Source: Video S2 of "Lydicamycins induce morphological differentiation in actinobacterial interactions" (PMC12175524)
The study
The authors grow soil actinobacteria from one Danish site in pairs on agar and ask whether, and through which secreted compounds, one strain affects the growth and development of its neighbour.

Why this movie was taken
Streptomyces sp. P9-2B2 had first been paired with Kitasatospora sp. P9-2B1; here it is paired with another isolate, Kitasatospora sp. P9-2B3, genetically very close to P9-2B1. Both are unmodified, with no fluorescent marker or added compound. Spore stock (10 µl per spot) was placed on potato dextrose agar, with co-cultured strains 1.5 cm apart, at 30°C. One plate is seen from above, with three pairs of spots in a left and a right column; which column is which strain is not labelled. In the related P9-2B1, the paper reads white as aerial hyphae and greenish grey as spores. By the methods, one image every 60 min; caption says 10 days; 228 frames. No clock or scale bar. The identification rests on the caption; some video numbers in the text and captions disagree.

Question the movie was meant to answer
Does the appearance of either strain's colonies change over time beside the other, and if so when and in which part of the colony?

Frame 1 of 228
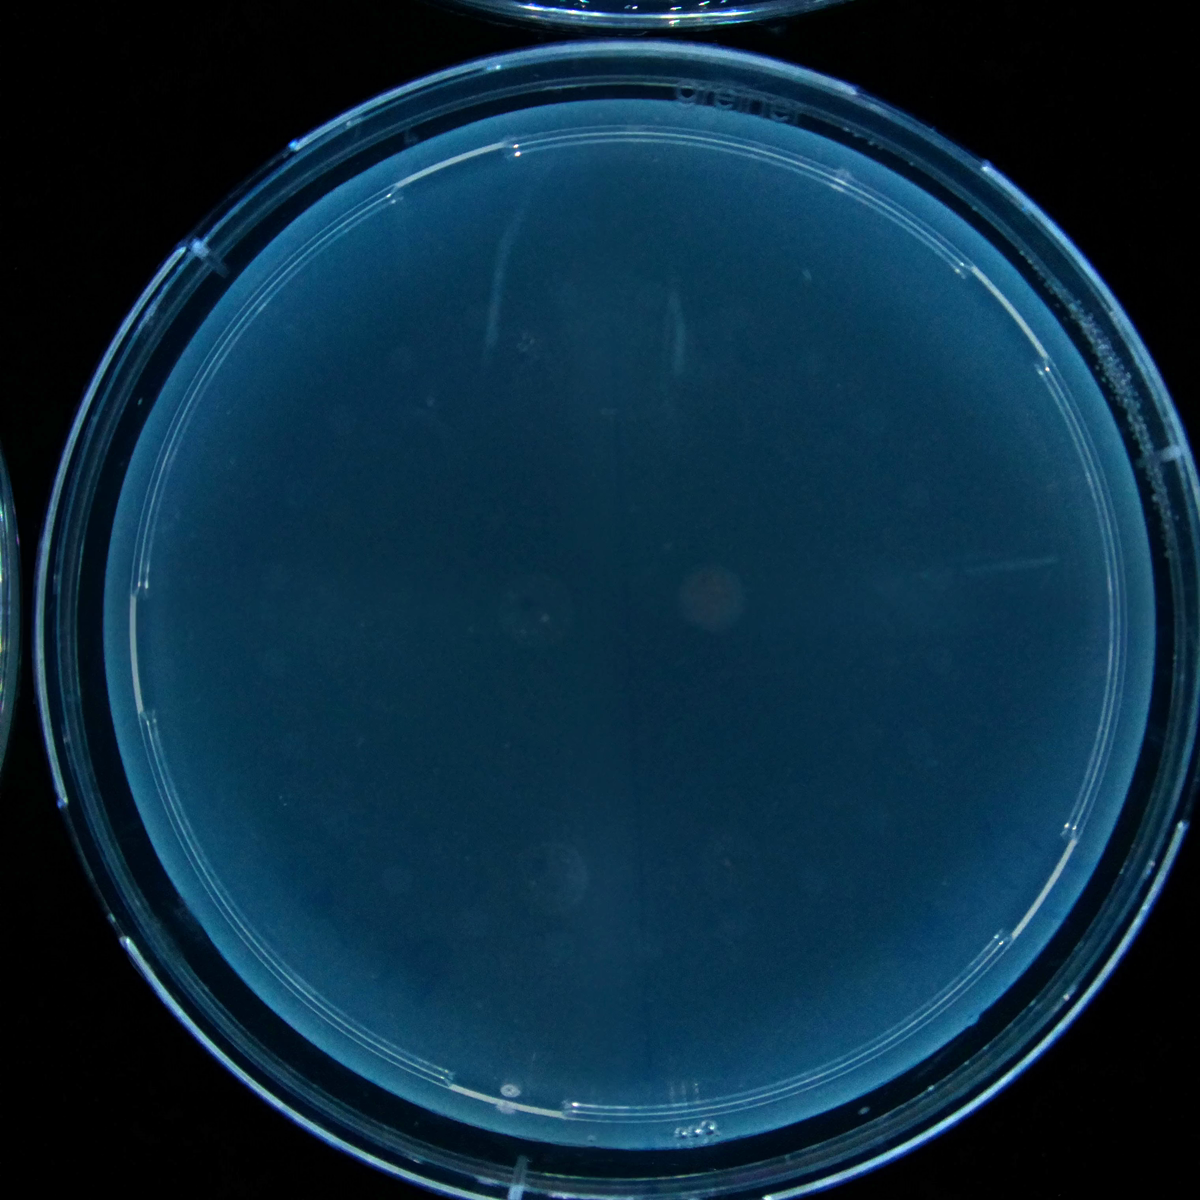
The two partners are filamentous soil bacteria, a Streptomyces (P9-2B2) and a Kitasatospora (P9-2B3), set out as dormant spores in three side-by-side pairs on nutrient-rich potato dextrose agar. In such actinobacteria, spores normally rehydrate and germinate within hours, and their hyphae extend at the tips and branch into a substrate mycelium that feeds on the agar. Later, usually as nutrients run down, hyphae rise into the air and divide into chains of spores, and antibiotics and other secreted metabolites are often made around the same transition. With 1.5 cm between spots, diffusible or volatile compounds could reach a neighbour before the colonies touch. The experiment therefore asks whether either strain alters the other's development, and whether the neighbour-facing edge responds differently from the rest. No strain is shown growing alone here, so asymmetry within a colony will be the main internal clue.

At this point neither strain has built a mycelium that can be seen. The inoculum itself shows as faint discs, and one is already distinct: the right-column spot of the middle pair carries a brownish deposit, probably a dense dose of pigmented spores. The doses therefore look unequal from the start, which could later affect timing. Germination, if under way, is far below this resolution, and the columns cannot yet be assigned to strains.

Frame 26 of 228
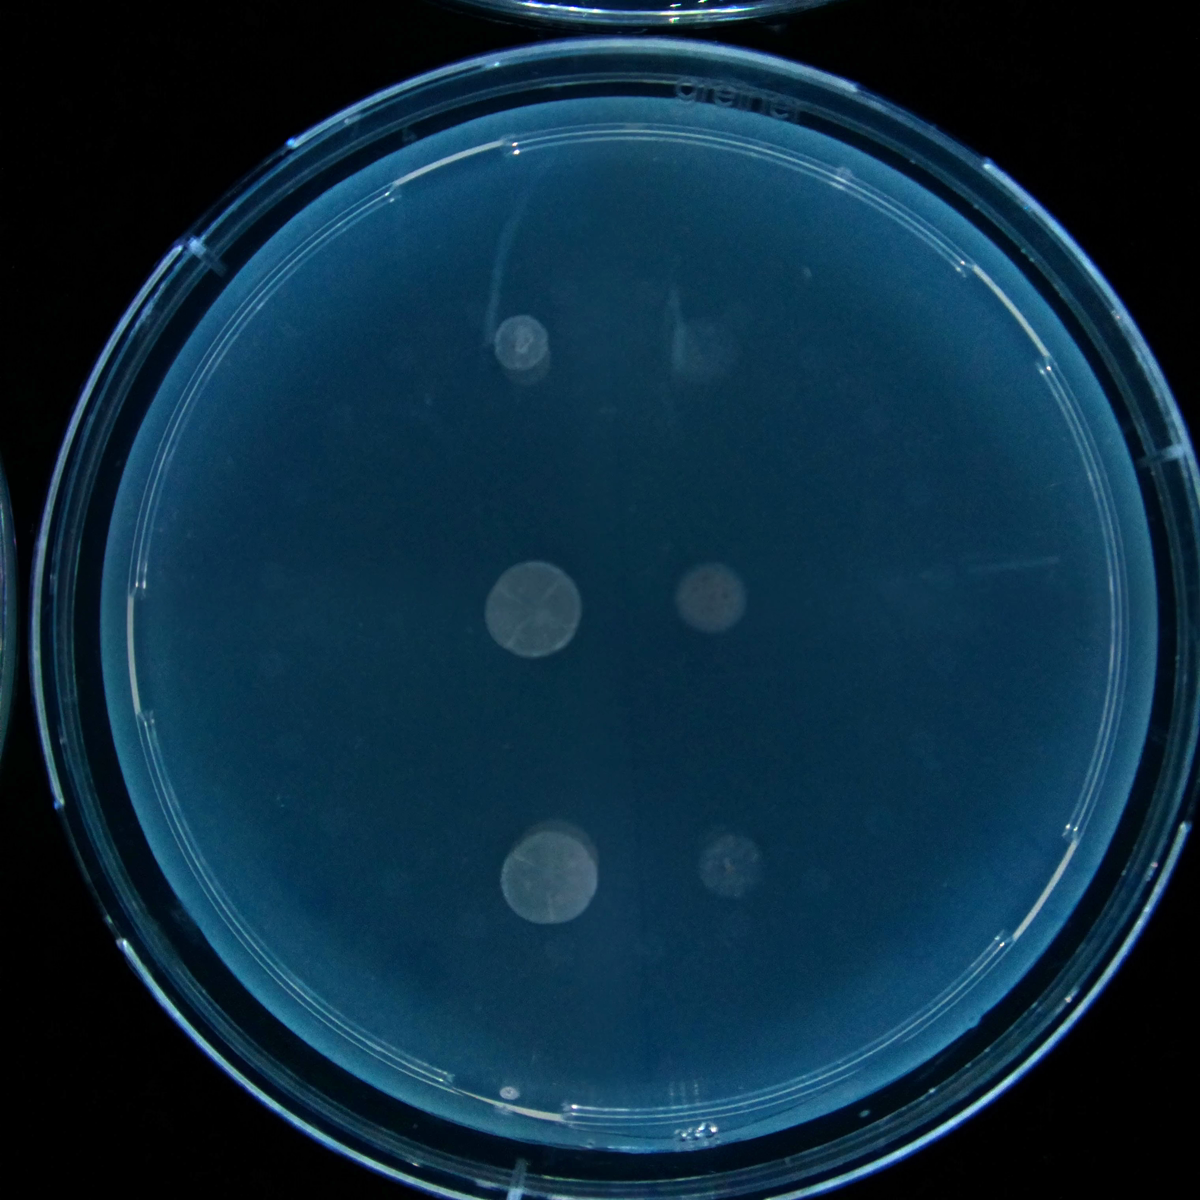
Both partners have left dormancy and are building mycelium, but the left-column strain is well ahead. Its two lower spots turn from faint traces into visible lawns by about frame 13, roughly 12 h in. They then thicken quickly and widen by about a fifth between frames 18 and 26, as expected if hyphal tips advance at the margin while branching fills in behind. The top left colony is smaller, probably because fewer spores landed there.

The right-column strain is only a thin film. It looks densest in the middle pair, but much of that is the brownish inoculum already present at the start; real thickening there begins only after about frame 13, and the bottom and top films appear later still. It probably germinates or branches more slowly, though a sparser inoculum could also explain the lag in those two. Suppression by its neighbour cannot be excluded without a solo culture.

The left colonies' pale grey is probably mostly substrate mycelium, with faint radial lines suggesting early wrinkling. Their outlines remain round, with no distinct neighbour-facing edge, so no directional interaction shows yet.

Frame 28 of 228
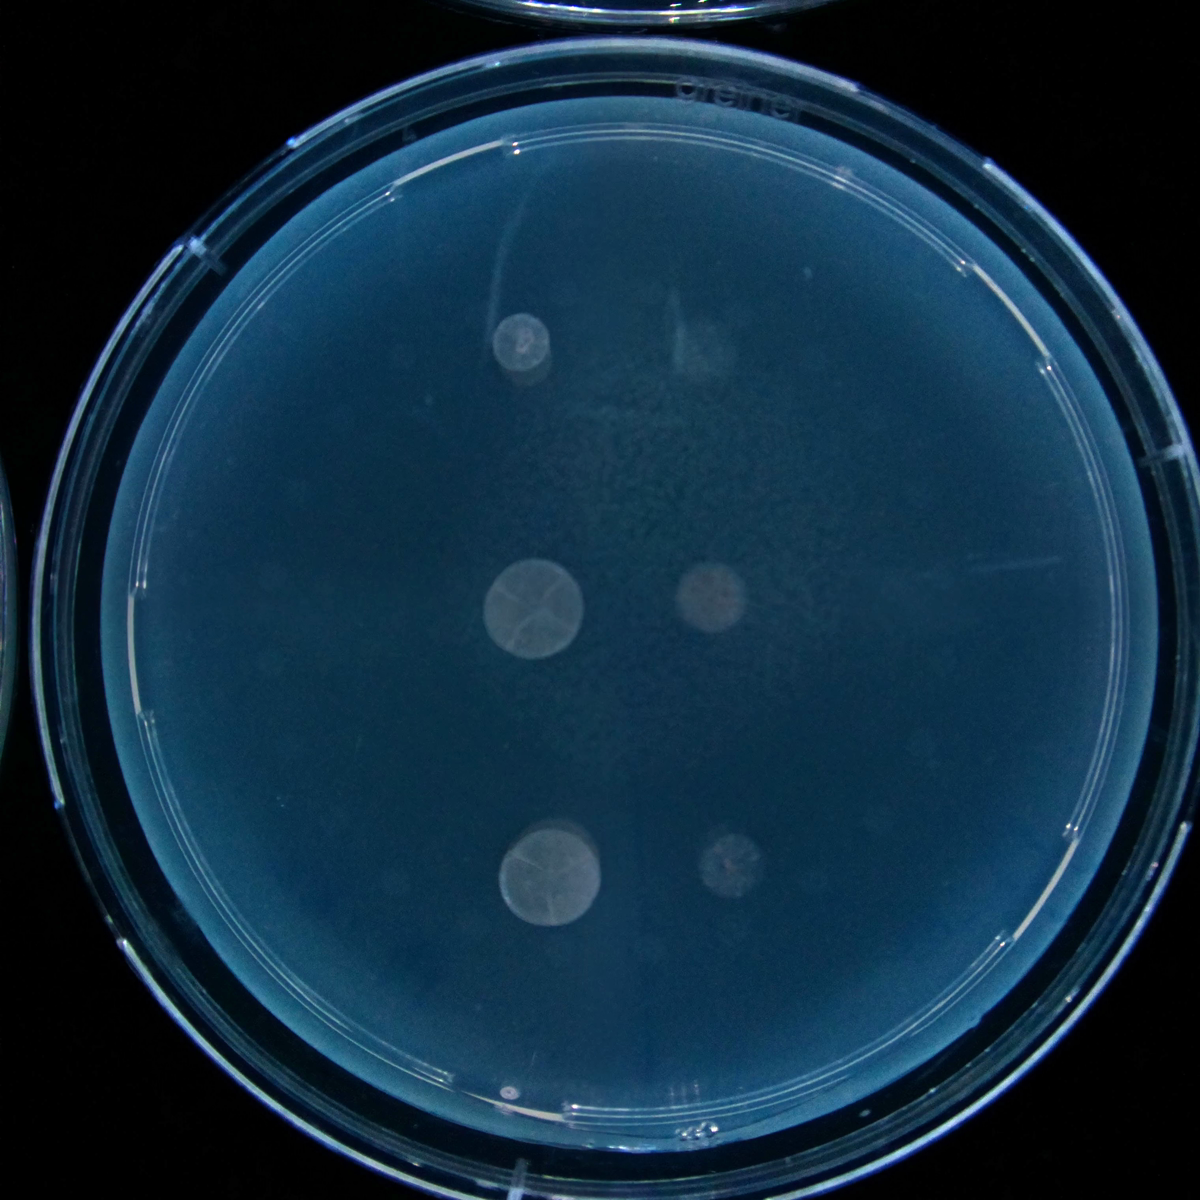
The left-column strain keeps extending at its margins: all three of its colonies widen by a few percent in about two hours, including the small top one, so that colony is expanding actively despite its late start. Taking the 1.5 cm spacing as a rough scale, the radius grows by about 0.1 mm per hour, close to the earlier pace. The ridges in the middle colony look sharper, probably because new hyphae inside the cohesive, agar-anchored mycelium push sideways and buckle it.

The right-column strain barely widens. Its bottom colony shows slightly clearer radial texture, perhaps early wrinkling of a denser mycelium, but this is near the detection limit.

Neither strain shows white aerial hyphae, spore pigment or a distorted neighbour-facing edge. The granular haze that spreads over the agar and mostly clears within an hour is probably lid condensation; mycelium or a secreted product would not vanish so quickly.

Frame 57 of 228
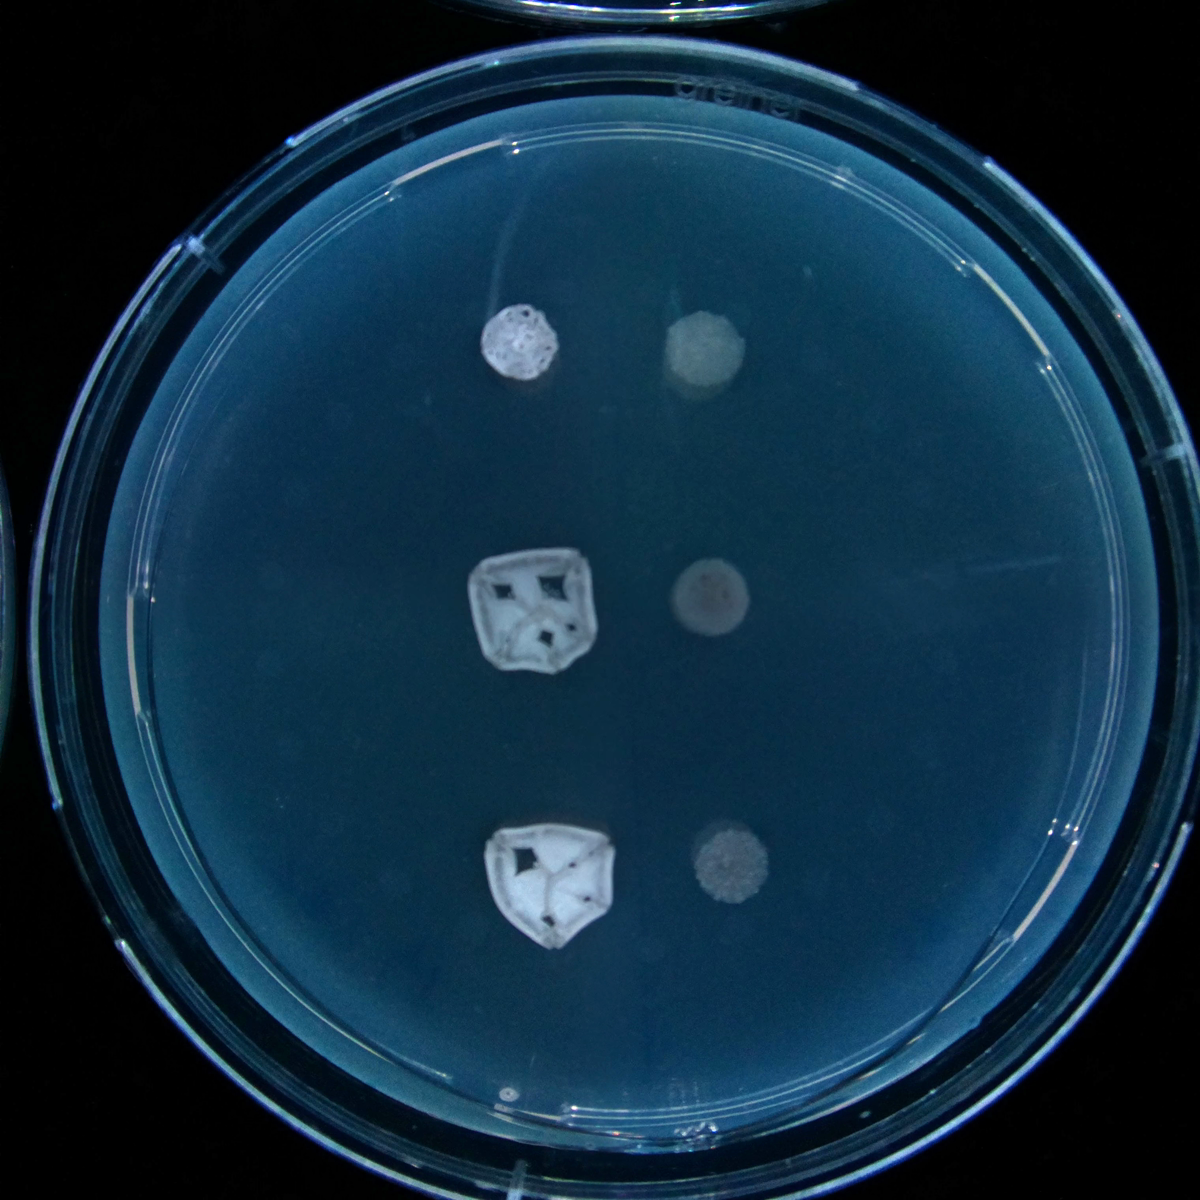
The left-column strain moves from vegetative growth to aerial development, after its mycelium has buckled and opened. By about frame 36 angular gaps open along the ridges of its two larger colonies and then widen, and by 38 to 40 the outlines lose their roundness, with corners where ridges meet the margin. This probably reflects growth stress lifting and tearing the cohesive mat, perhaps with the agar beneath; lysis would less readily give such sharp edges. Radial growth slows to about 0.04 mm per hour.

Whitening follows, in the small top colony by about frame 47, the bottom one by 50 and the middle one by 55, consistent with aerial hyphae. In the larger colonies it fills the panels between ridges, leaving a greyer band inside the rim, probably younger mycelium. The neighbour-facing side shows no consistent difference.

The same sequence of buckling, tearing and whitening occurs in the companion movie of P9-2B2 grown alone, and in its pairing with P9-2B1. The left column is therefore almost certainly the Streptomyces P9-2B2, and this behaviour needs no neighbour. The right column would then be Kitasatospora P9-2B3. It thickens but stays grey, and its once barely visible top colony catches up, so that delay was not lasting inhibition.

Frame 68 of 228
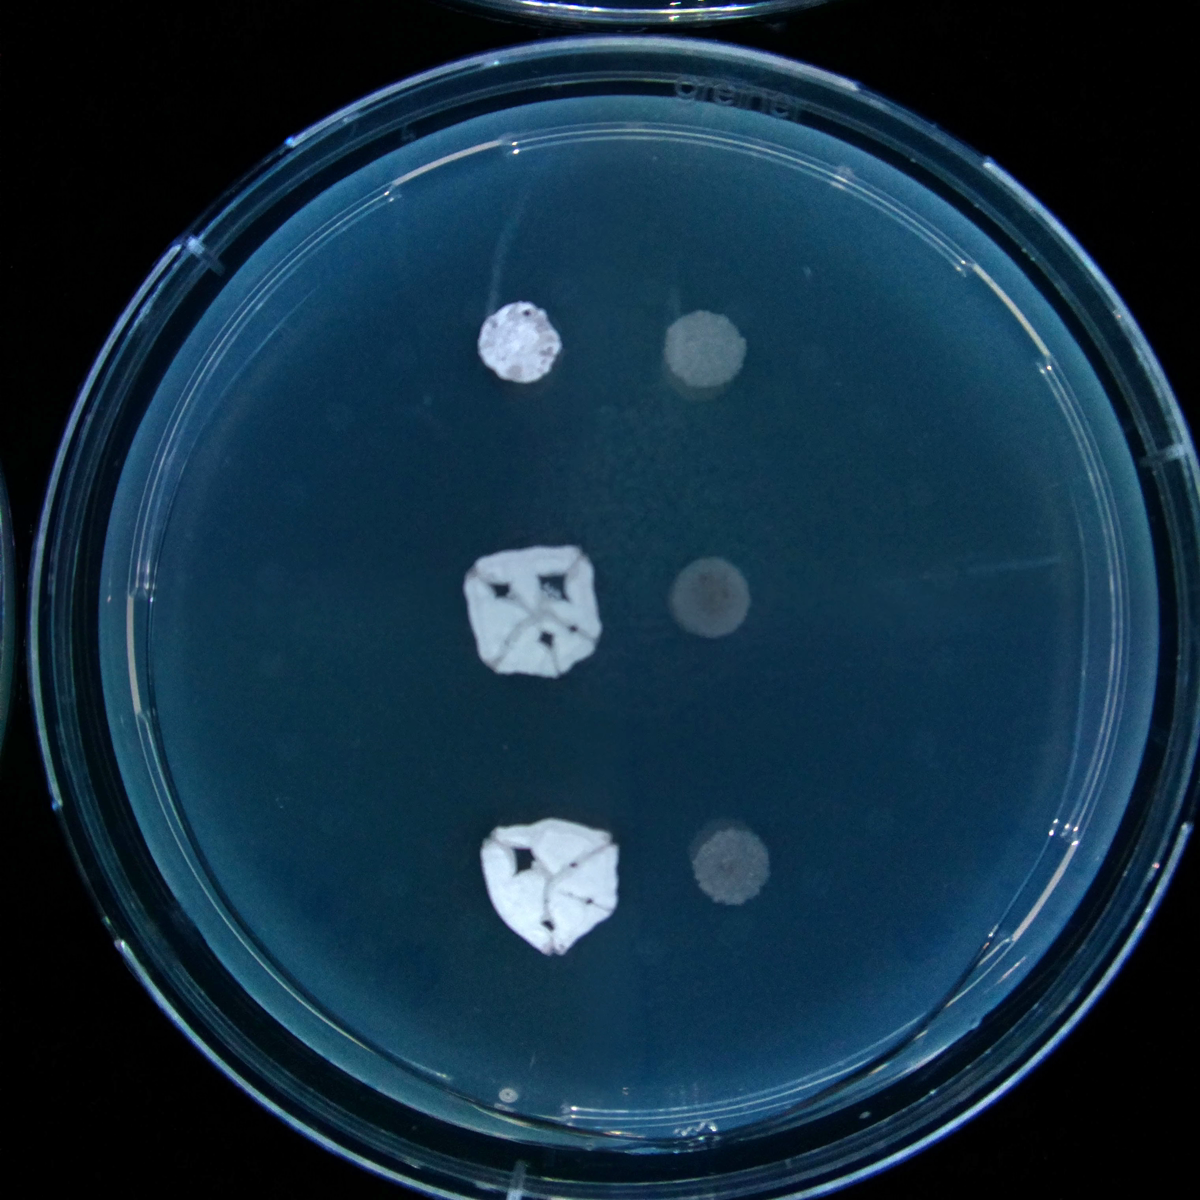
The left-column strain completes the aerial phase at its colony margins. The greyer band inside the rim fills with white, by about frame 63 in the bottom colony and 66 to 68 in the middle one, keeping the order in which they began. This supports reading the band as younger mycelium that had not yet raised aerial hyphae. The last grey lingers mainly along the upper and outer rims, so the neighbour-facing edge is certainly not delayed; whether it is slightly ahead is too subtle to call.

The larger colonies still gain 0.03 to 0.04 mm of radius per hour, so aerial development and outward growth overlap. The gaps stop widening and begin to close: the largest one in the middle colony shrinks by about a quarter, from roughly 3.2 to 2.4 square millimetres. Pale specks inside it, visible from about frame 60, may be regrowth on exposed agar. No clear greenish-grey spore layer appears.

The right-column strain widens only slightly and remains grey. The brownish centre of its middle colony sits where the inoculum lay at the start and is probably leftover spores rather than new pigment. Slow development and inhibition remain indistinguishable here.

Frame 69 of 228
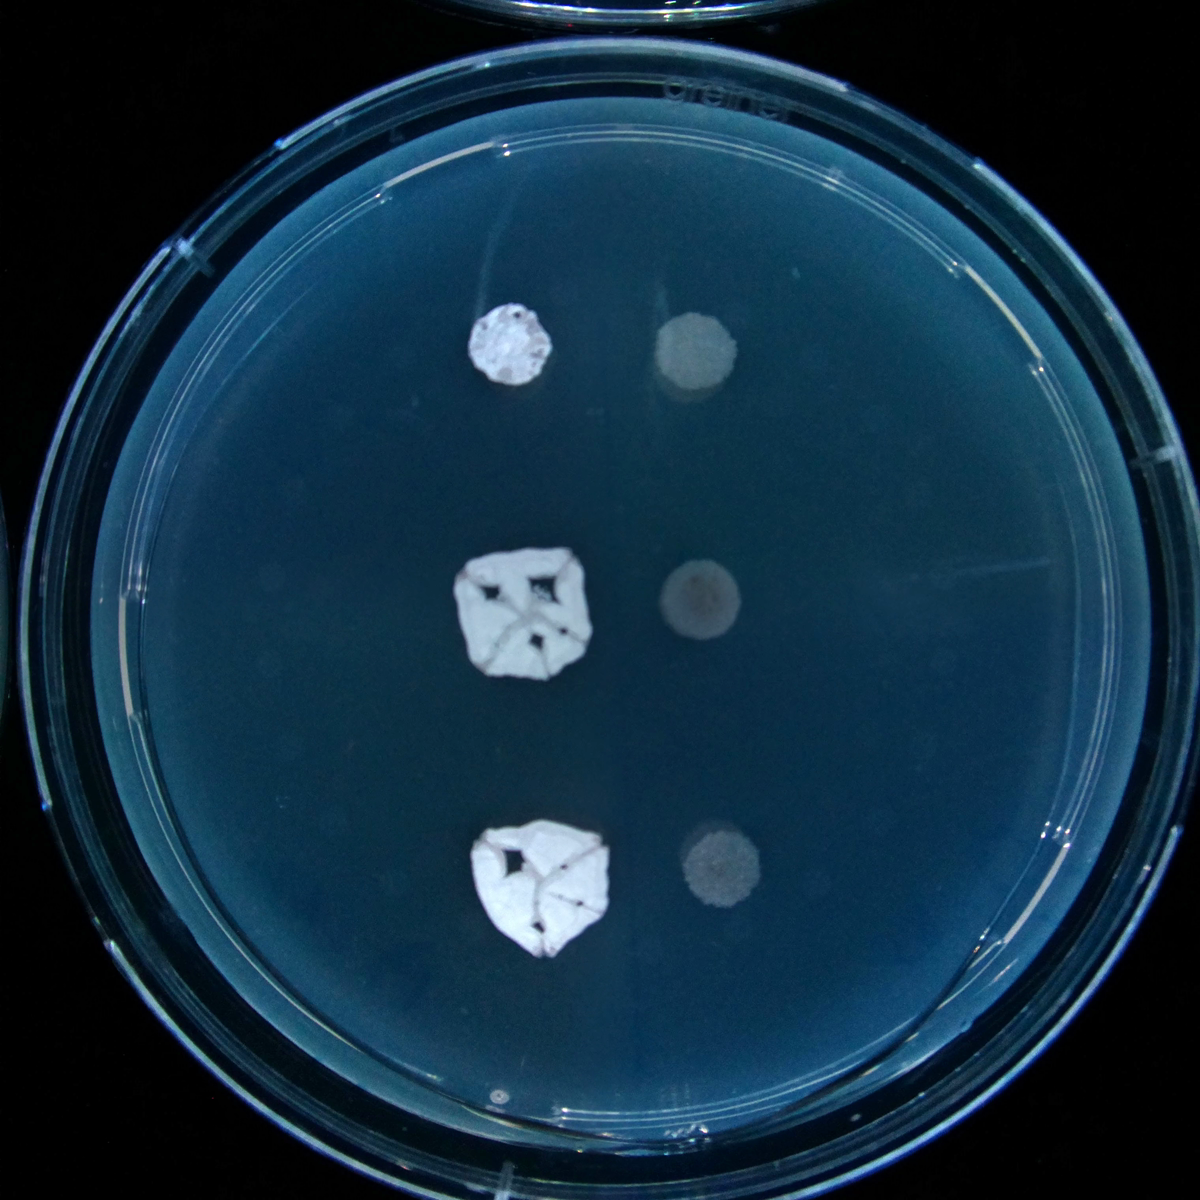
Neither strain visibly changes its development in this hour. All six colonies move together with the dish rim, so the plate was displaced; the colonies did not migrate or grow in one direction. Relative to each other, they keep the same spacing and outlines.

The left-column strain keeps its white aerial layer, with the same ridges, gaps and pale specks in the middle colony, and shows no greenish-grey spore colour. Its recent spread of 0.03 to 0.04 mm of radius per hour would be too small to resolve here, so the mycelium may still be extending. Spore formation could also be under way inside the aerial hyphae without showing, since pigment usually comes late.

The right-column strain stays grey, with the same brownish inoculum at the centre of its middle colony. Neither strain's neighbour-facing edge reacts distinctly, so any interaction is either slower than this interval or not yet visible.

